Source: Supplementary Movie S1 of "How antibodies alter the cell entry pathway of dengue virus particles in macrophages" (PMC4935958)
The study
The authors add dengue virus, with or without bound antibodies, to mouse macrophage-like P388D1 cells and use live imaging, inhibitors and mutant proteins to study how the particles enter the cells.

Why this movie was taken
It is an example from the single-particle tracking. Standard dengue virus (serotype 2, grown in mosquito cells) was labelled in its membrane with the lipophilic dye DiD, coated with a human antibody against the viral E protein, and added to live P388D1 cells at 37 °C. DiD is largely quenched when packed in the viral membrane and becomes brighter if it is diluted into another membrane. Only the DiD channel is shown, in false colour: purple is low intensity, yellow is high. The cell itself is not visible. Epi-fluorescence, 1 frame per second; the legend says 70 frames, the file has 73. Time after virus addition and scale are not given.

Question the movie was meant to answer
How does a single antibody-coated particle move over time, and does its DiD intensity change, and if so when and where?

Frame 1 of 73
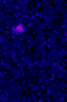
The system is an antibody-coated dengue particle meeting a macrophage-like cell. The virion, about 50 nm across, has a lipid membrane taken from its mosquito host cell and studded with E, the protein that both attaches and fuses. With antibody bound to E, the particle can also engage Fcγ receptors, the route behind antibody-dependent enhancement of infection. In other work, uncoated dengue is usually taken up by endocytosis, often through clathrin-coated pits, while antibody-coated particles are reported to enter through Fc receptors by a phagocytic route (PMC4933910). Either way the vesicle can travel along the cytoskeleton. As it acidifies, E rearranges into trimers and merges the viral and vesicle membranes. Here that lipid mixing would dilute DiD, relieve its quenching and make the spot brighten sharply. DiD reports mixing of lipids only, so it would not show by itself that a pore opened or that the genome escaped.

At present one compact DiD source stands above a dim, noisy background, at an intermediate intensity. This fits a particle whose dye is still largely quenched, so probably unfused, though only later frames can test that. The spot is blurred by optics, so it could be one virion or a small cluster. With the cell unseen and no earlier frame, I cannot tell whether it sits on the surface or already inside a vesicle.

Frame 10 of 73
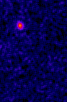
The particle stays held in place over these nine seconds, jittering and ending less than a spot's width from where it began. A virion free in medium would diffuse out of view within a second or so, so this one is probably tethered, either by E or antibody binding receptors on the cell surface or by confinement in a vesicle that is not being transported. Nothing here resembles a sustained motor-driven run.

The DiD signal dips and spreads after one second, then climbs steadily for eight seconds to a peak nearly half again above its starting level. As the peak rises the spot tightens, which suggests that the particle moved axially into focus, perhaps as the membrane or vesicle carrying it shifted. Focus may not be the whole story, because the signal summed over the spot is also about a third higher at the end. Early dequenching by lipid mixing is therefore possible, but E-driven fusion should be abrupt and this climb is gradual. I would not call fusion yet; whether the rise continues or reverses will help decide.

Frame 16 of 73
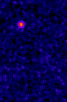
The particle is still held in place and probably unfused. Over these six seconds it creeps slowly in one direction, by less than a spot's width. That is far too little for a sustained motor-driven run, which at speeds typical of microtubule motors would cover a micron or so in a few seconds, although the missing scale makes this comparison approximate. A virion bound to receptors on a slowly shifting membrane, or one in a vesicle trapped in the cell cortex, would move like this, and the movie cannot separate the two.

The DiD climb seen by frame 10 levels off without being lost. The signal dips a second later, recovers over the next few seconds and ends about where this interval began, so the peak stays above the opening frames. The spot is also narrower than in those frames, and its summed signal is only about 15% higher, so most of the gain looks like better focus. Lipid mixing through E should give a sharp jump in total signal. The dye appears to remain packed in the viral membrane.

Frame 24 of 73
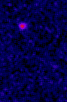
The particle remains confined and shows no sign of lasting fusion over these eight seconds. It shifts by a fraction of a spot's width in the first two seconds, then almost stops. A short move followed by a pause fits a load tethered to a membrane or held in the crowded actin cortex, being nudged rather than hauled. A virion on surface receptors and one in a newly formed, stationary endosome would still look alike.

DiD slides down for a few seconds, flares at frame 22 to the highest level so far, and then falls over the next two seconds to the lowest of the interval, with the spot spreading slightly. A one-second flare that is lost at once is not E-driven lipid mixing, because diluted dye should not repack. The final dip lowers the summed signal as well as the peak, so the particle probably moved out of focus, or the frame is noisy. One frame cannot show whether this is the start of movement; a following displacement would favour movement.

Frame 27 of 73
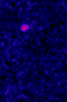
The particle has become more mobile without fusing. Over these three seconds it shifts slightly, then takes two larger steps of roughly a third of a spot's width each, where earlier it had almost stopped. The second of these largely reverses the first along one axis, while the particle keeps a small net gain to one side, less than half a spot's width in all. This is not a motor-driven run. It looks more like a load whose tether has loosened, such as a virion diffusing with its receptors on the membrane or an endosome jostled in the actin cortex. A brief, failed motor attachment is also possible. The displacement lends modest support to the idea that the spreading at frame 24 was early movement, though two steps are thin evidence.

DiD recovers for one second, then its peak sinks slightly below the frame 24 level as the spot elongates, probably from motion during exposure or noise. With no lasting rise, the dye still appears packed in the viral membrane.

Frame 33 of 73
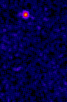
The particle breaks out of confinement, probably because the membrane or vesicle holding it has been picked up for transport. For the first five seconds it only wanders within less than half a spot's width. In the last second it leaps about one and a half spot widths, far more than any earlier step, and leaves its old site empty. If the spot is near the optical limit, that is roughly half a micron or more, within the speed range of motors on microtubules. An endosome attaching to dynein or kinesin would explain it, but so would a virion released from its tether, or a shift of the cell or stage. Only continued steps in the same direction would favour motors.

DiD flickers, drops and spreads just before the leap, then becomes the brightest and roundest of this interval. The dip probably reflects defocus or motion during exposure. The rebound could be refocusing or early dequenching; one frame cannot establish fusion, so persistence is the test.

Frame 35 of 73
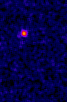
The particle reverses, sweeping back through its old site and out on the far side. In the first second it slips back about a third of a spot's width, then leaps about two and a half widths on a similar heading, almost exactly opposite to the leap at frame 33. By the earlier rough scale that is about a micron in one second, within reach of dynein or kinesin. Vesicles carrying both motors do run, pause and reverse in other work (PMC10662051), so an endosome changing motors is possible. But continued steps in the same direction were my test for motors, and they did not come. An out-and-back swing along one line also fits a jolt of the cell or stage, or a moving surface protrusion with the virion attached; in this study's actin recordings, such protrusions catch virions outside the cell and draw them in. A virion set free in medium should wander and soon leave focus, yet this one stays sharp.

DiD dips slightly during the slip and then recovers to about its frame 33 level. The rebound has held but not grown, and the spot is still compact, so I see no dequenching jump. The particle has become mobile before any detectable fusion, but whether it is internalised remains open.

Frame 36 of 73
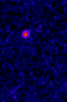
The particle has stalled again straight after its long reversed leap, shifting by only about a quarter of a spot's width in this second. Whatever moved it therefore acted briefly. An endosome whose motors detached, or which met an obstacle such as a filament crossing or another organelle, would stop this abruptly, and a second pause fits a stop-and-go pattern. It is also what an out-and-back jolt of the cell or stage could leave behind, so one more second does not settle the cause. The particle now rests more than a spot's width beyond its old site, on the opposite side from the first leap. Its staying put argues further against a virion free in the medium, since that would keep wandering.

DiD sinks by about a fifth at its peak and the spot stretches a little, within the flicker seen before and probably from small motion or defocus. Dequenching would push the signal up and hold it there, so the dye still appears packed in an unfused viral membrane.

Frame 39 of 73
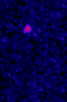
The particle creeps for two seconds and then moves back toward its original site, probably as an endosome re-engaging a motor or as membrane settling after a disturbance. It shifts by less than a quarter of a spot's width in each of the first two seconds, then by about half to two-thirds of a width in the last, roughly a few tenths of a micron on the earlier rough scale. That is slower than the two leaps but still within motor speeds. The swings of the last seven seconds have thus nearly cancelled along their common line, leaving the particle less than a width from where it sat at frame 32. Opposing motors could do this, but so could a cell, protrusion or stage that was displaced and recovered, so this excursion alone is weak evidence for transport.

DiD peaks slightly higher in the first second as the spot tightens, then falls below the frame 36 level as the spot broadens, with a short tail trailing the last step, probably from motion during exposure or noise. The summed signal hardly changes at the brief peak, so this is focus and not dequenching. The virion still appears unfused.

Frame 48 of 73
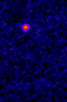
The particle has stopped travelling and now shuttles within a small area, as an endosome would if its motors had disengaged, were pulling against each other, or were held by surrounding cytoskeleton. It holds, shifts about a quarter of a spot's width, holds for three seconds, hops back nearly half a width, holds again, then reverses by a similar distance in the last second. These reversals leave little net gain, so the renewed step at frame 39 did not become a run. A virion on a restless surface membrane would look similar.

DiD stays dim and uneven while the particle lingers. It flares at frame 46, drops straight back, then rises again in the final second to about the same peak, with a round, compact spot. The summed signal rises by about a quarter in that last step, more than sharpening alone should give, so early E-driven lipid mixing is worth considering. But an almost equal flare was lost within a second just before, and diluted dye should not repack. Only persistence or further brightening would support fusion.

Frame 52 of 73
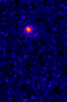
The particle stays in its small area and is probably still unfused, though its DiD signal is edging up. It makes two steps of about a quarter of a spot's width with a near-hold between them, then hops about half a width, partly back against the step before. The net gain is only about half a width in four seconds, so nothing resembles the earlier leaps. An endosome jostled by actin and only briefly gripped by motors would move this way, as would a virion on a shifting surface membrane.

The rise at frame 48 did not hold cleanly: the spot shrinks and dims a second later. DiD then climbs to a peak above frame 48 and keeps it for the last two seconds, even through the hop. That persistence is mildly in favour of early lipid mixing, but the gain is small and gradual, whereas E-driven fusion should dequench sharply. A slow return to focus, or vesicle movement in depth, explains it equally well.

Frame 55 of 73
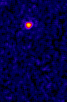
The particle mostly lingers for two seconds and then moves off, as an endosome would if a motor briefly gained the upper hand over whatever was holding it. It creeps sideways by less than a quarter of a spot's width in each of the first two seconds, then jumps about three-quarters of a width along a different axis. That is comparable to the step at frame 39 and shorter than the earlier leaps, so motors are plausible, but a virion dragged by a shifting surface membrane would also fit.

The persistence I noted at frame 52 weakens at once, since DiD dips a second later and only partly recovers in a narrower spot. With the jump it rises clearly above the frame 52 level, and the bright core widens as the peak climbs, so total signal probably increases. Early E-driven lipid mixing could do this, but the rise coincides with movement, which could also bring the particle into focus. It is one frame and still modest, so fusion remains unproven.

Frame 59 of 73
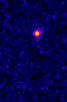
The particle jostles for three seconds and then runs, as an endosome would if it were loosely held and then gripped by a motor. It steps about half a spot's width, slips part of the way back, and steps again on a different heading. In the last second it leaps about one and a quarter widths, the largest move since the leap at frame 35 and, by the earlier rough scale, within microtubule-motor speed. The repeated pause-and-leap pattern makes a single jolt of the cell or stage unlikely, though dragging along the surface with receptors cannot be ruled out.

The DiD gain at frame 55 did not last: the signal drops a second later, recovers only partly for two seconds, then returns with the leap to about the frame 55 level or slightly above. Viral lipid already diluted into the endosomal membrane should not requench, so that rise was probably not full fusion. Movement in depth could add such swings. Even so, the spot is no tighter than around frame 50, while the floor between swings now sits about where the peaks lay then, so average DiD is creeping up. A slow leak of dye or partial lipid mixing could underlie that drift, but the virion still looks unfused.

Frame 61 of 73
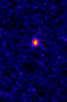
The particle now extends its leap into its first movement lasting several consecutive seconds, as expected for an endosome whose microtubule motor keeps its grip. After the leap at frame 59 it veers by about a right angle and covers about two-thirds of a spot's width, then slightly more on a heading some 40° further round. By the earlier rough scale that is a few tenths of a micron per second, within the range of dynein or kinesin. Three seconds of travel without a slip back, for a net gain of about two widths since frame 58, support directed transport better than the isolated leaps did. The bends mean it is not one straight track, and a virion drawn along the surface with its receptors, perhaps by actin flow, could also move this way.

DiD dips slightly and then returns close to its frame 59 level, while the spot stretches along the direction of travel, probably from motion during exposure. The signal has stayed fairly high for three seconds, but without a jump beyond the earlier flicker. The virion therefore appears to be travelling unfused, although gradual early lipid mixing cannot be excluded.

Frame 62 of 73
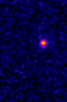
The endosome thought to carry the particle keeps moving but turns sharply, as it might if it switched to a crossing microtubule or its load passed to another motor. The particle covers about one and a quarter spot widths in this second, faster than either step of the run before it and, on the earlier rough scale, still within reach of dynein or kinesin. The new heading is roughly at right angles to the axis along which the spot was stretched at frame 61. The run therefore lasted only two seconds along one line, which slightly weakens my case for steady transport on a single track. A virion carried by a moving surface membrane could also veer like this.

DiD peaks slightly lower and the spot is rounder, all within earlier flicker. This leap brings no brightening, so movement and signal are not reliably coupled, and with no dequenching jump the virion still appears unfused.

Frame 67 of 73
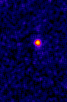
The particle's quick run gives way to a back-and-forth and then a slow drift, as if its presumed endosome were caught between opposing motors or held by surrounding cytoskeleton. It hops about half a spot's width, slips most of the way back a second later, then drifts for three seconds with steps of a quarter to half a width. These steps all carry it sideways the same way but wobble across that path, so its net gain is just under one width. Weakly biased motion of this kind also fits a virion carried on a drifting surface membrane.

DiD peaks after one second and again at the third, almost to the top of the display range, but each peak collapses within a second, the second to slightly below the frame 62 level. It ends modestly above it. Dye diluted by complete E-driven lipid mixing should not repack, so neither peak marks fusion. Beneath the flicker, though, the average summed signal is now about half again that of frames 39 to 48 and about 30% above frames 49 to 54, with the spot no wider or tighter than in the latter. Focus alone does not readily explain that, so a slow dye leak or partial membrane merger deserves more weight, as do uneven illumination and a gradual change in depth.

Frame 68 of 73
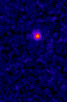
The particle breaks from its slow drift with another quick step, as its presumed endosome would if one motor gained the upper hand over whatever was restraining it. It covers about one spot width in this second, faster than any step of the drift and, on the earlier rough scale, within reach of dynein or kinesin. It moves across the drift and almost opposite to its heading at frame 61, so this looks like a pull back the other way, as a switch between opposing motors could give. A virion jerked along with its surface receptors would look the same, and one step cannot establish a run.

DiD falls by about a fifth in both peak and summed signal, to below the frame 62 level, and the bright core shrinks. The slow rise of the last 20 seconds is therefore not accelerating here. A faint haze lies mainly ahead of the particle and to one flank, so it is not a simple motion trail; it is close to background noise and too weak to read as viral lipid spreading. The virion still appears unfused.

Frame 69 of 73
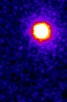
The virion's membrane has very probably begun to merge with the membrane of its endosome, letting DiD dilute and dequench. Within one second the signal goes from an ordinary level to saturation, and the spot becomes several times broader in a roughly round shape. The summed signal rises at least twelvefold on the displayed scale, and more in truth because the core is clipped. Refocusing could not add this much, and no second DiD source bright enough to supply it was nearby. Slow lipid exchange or breakdown should take longer. In other work, the same DiD assay for dengue in macrophages is blocked by ammonium chloride, which prevents acidification (PMC4933910), so this abrupt jump makes an acidified endosome or phagosome much more likely than the surface position I kept open. It also shows how small the earlier fluctuations were.

The endosome also moves about one original spot width in this second, veering but still travelling the same general way as at frame 68, so fusion probably occurred during transport. Much of the apparent size is glare from a saturated source and does not measure the endosome. Pore opening or genome release remains unseen. Persistence is the remaining test.

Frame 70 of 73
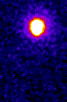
The merged state persists, which strengthens the case that E has joined the viral and endosomal membranes. DiD stays saturated a second later, whereas every earlier rise fell back within seconds, as expected if dye diluted into a larger membrane cannot repack. The glare does not grow further; its outer rim narrows and the summed visible signal falls by about a tenth. Most dequenching was therefore probably complete within about a second of its start, although saturation would hide a further rise at the centre. The slight shrinkage could reflect bleaching, a small focus shift or some dye leaving with other membrane, and does not suggest that fusion reversed.

The endosome still moves, by a little under half the width of the saturated core, so lipid mixing has not halted its transport. It veers sharply but keeps advancing in the general direction taken since frame 68, at a speed that still suits a microtubule motor. The bright core has become oval, but its long axis lies oblique to this step, so motion during exposure explains it only partly; uneven glare could do the rest. I would not read it as a tubule or a dividing endosome.

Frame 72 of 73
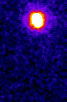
The endosome stays in its merged state and keeps travelling, now on a steadier course. DiD is still saturated three seconds after the jump, which makes a passing focus change or noise very unlikely and fits viral lipid that has become part of the endosomal membrane. In other flaviviruses, dequenched dye stayed in its punctum for about four minutes after fusion (PMC3764215), so a stable plateau is expected. The saturated core shrinks a little overall, through bleaching, a small focus shift or dye leaving with other membrane. No separate DiD spot buds off, so sorting into another compartment is not shown.

The endosome advances on nearly the same heading in both seconds, by about a quarter to a third of the core's width each time. Together with the steps since frame 68, this makes the longest directed run so far, a net gain of more than three original spot widths in five seconds, beginning just before the jump and continuing through it. A microtubule motor that keeps its grip explains this best, so fusion did not end transport. If this virion still carries its antibody, the coating did not prevent E from mixing the membranes here. Pore opening and genome release remain untested.

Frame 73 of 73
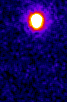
The endosome nearly pauses while its membrane keeps the viral lipid, as it might if its motor briefly let go or stalled. It shifts only about a tenth of the saturated core's width in this second, slightly backward, so the directed run that began at frame 68 stops after five seconds. DiD remains saturated four seconds after the jump, and the core shrinks only slightly, within what bleaching or a small focus shift could cause. The core stays oval although the endosome is almost still, so motion is not the main reason for its shape; glare or a slightly elongated source could be. No other DiD source appears nearby, so viral lipid has not visibly been sorted elsewhere.

Taken together, the antibody-coated particle lingered, moved in bursts and then dequenched within one second while still moving, most simply E-driven fusion from a transported endosome. A wait for acidification would fit, but the time since virus addition is unknown, and neither pH nor the endosome is seen here. One particle cannot show how antibody alters this timing, and genome release remains untested.

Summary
A dengue virion carries E, which attaches it to cells and, after endosomal acidification, merges viral and endosomal membranes. Bound antibody can also link it to Fcγ receptors, a phagocytic route in other work (PMC4933910). Here DiD reports that merger by dequenching as viral lipid dilutes.

Counting from the first frame, the particle stayed confined for about 31 s, as expected if tethered to surface membrane or held in a stationary vesicle. At 32 and 34 s (frames 33 and 35) it leapt out and then back through its old site in the opposite direction, returning close to it by frame 39. That excursion could be a motor reversal or a jolt of the cell, a protrusion or the stage. It then shuttled locally and moved in bursts from about 54 s, with changes of heading. The later bursts suggest an endosome intermittently pulled by microtubule motors, although neither is visible. DiD fluctuated on a slowly rising average, but every bright spell fell back, so the virion probably remained unfused. At 68 s (frame 69), DiD jumped to saturation within one second, at least twelvefold in summed signal, while the particle was moving. It stayed saturated to the end (72 s) as the particle travelled on and nearly paused in the last second. E-driven fusion within an acidified endosome or phagosome is the simplest explanation.

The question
The movie answers most of this clearly for one particle. Its motion is confined at first (frames 1–32), makes an out-and-back excursion (frames 33–39), lingers (frames 40–54), and is then intermittent and fast with reversals (frames 55–73). DiD drifts up by about half between frames 39–48 and 61–68, without a lasting jump, rises abruptly at frame 69, and remains saturated through frame 73. The jump occurs during movement, about three spot widths from the starting site.

The cellular location is answered only by inference: without a cell outline, endosome marker or pH sensor, an endosome is likely but not shown. Saturation allows only a lower bound on the rise, time since virus addition is unknown, and genome release and antibody's effect on timing are untested.

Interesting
First, the longest directed run spans fusion. From frame 67 to 72 the particle gains more than three spot widths in five seconds, nearly opposite to its heading at frame 61. It turns one second before the jump, so fusion did not trigger the turn if lipid mixing began with the jump. Opposing motors on one vesicle can produce reversals unaided (PMC10662051), and the coincidence may be chance. I am confident of the run and reversal, but not of the cause. Labelling microtubules and inhibiting dynein, across many particles, would test it.

Second, DiD rises slowly before fusion. Average summed signal grows by about half over some 20 s. From frame 49 onward it rises by about 30% with no change in spot width, so sharper focus alone is a poor explanation. Slow lipid leakage, partial membrane merger, uneven illumination or movement in depth remain possible. The signal drops by a fifth at frame 68, so the rise does not ramp smoothly into the jump. I am fairly confident of the rise, but not of its cause. Three-dimensional tracking with a non-quenching second label, and a fusion-blocking E mutant, would separate these.

Third, viral lipid stays with one source for four seconds after the jump, with no visible separate carrier, and the summed visible signal falls by less than a fifth. In other flaviviruses, dequenched dye stayed in place for about four minutes (PMC3764215), so this plateau is too short to show a difference. Fusion therefore need not stop transport or immediately scatter viral lipid; I am moderately sure, since glare could hide small carriers. Longer unsaturated imaging with Rab5, Rab7 and a labelled capsid would follow lipid, compartment and core.

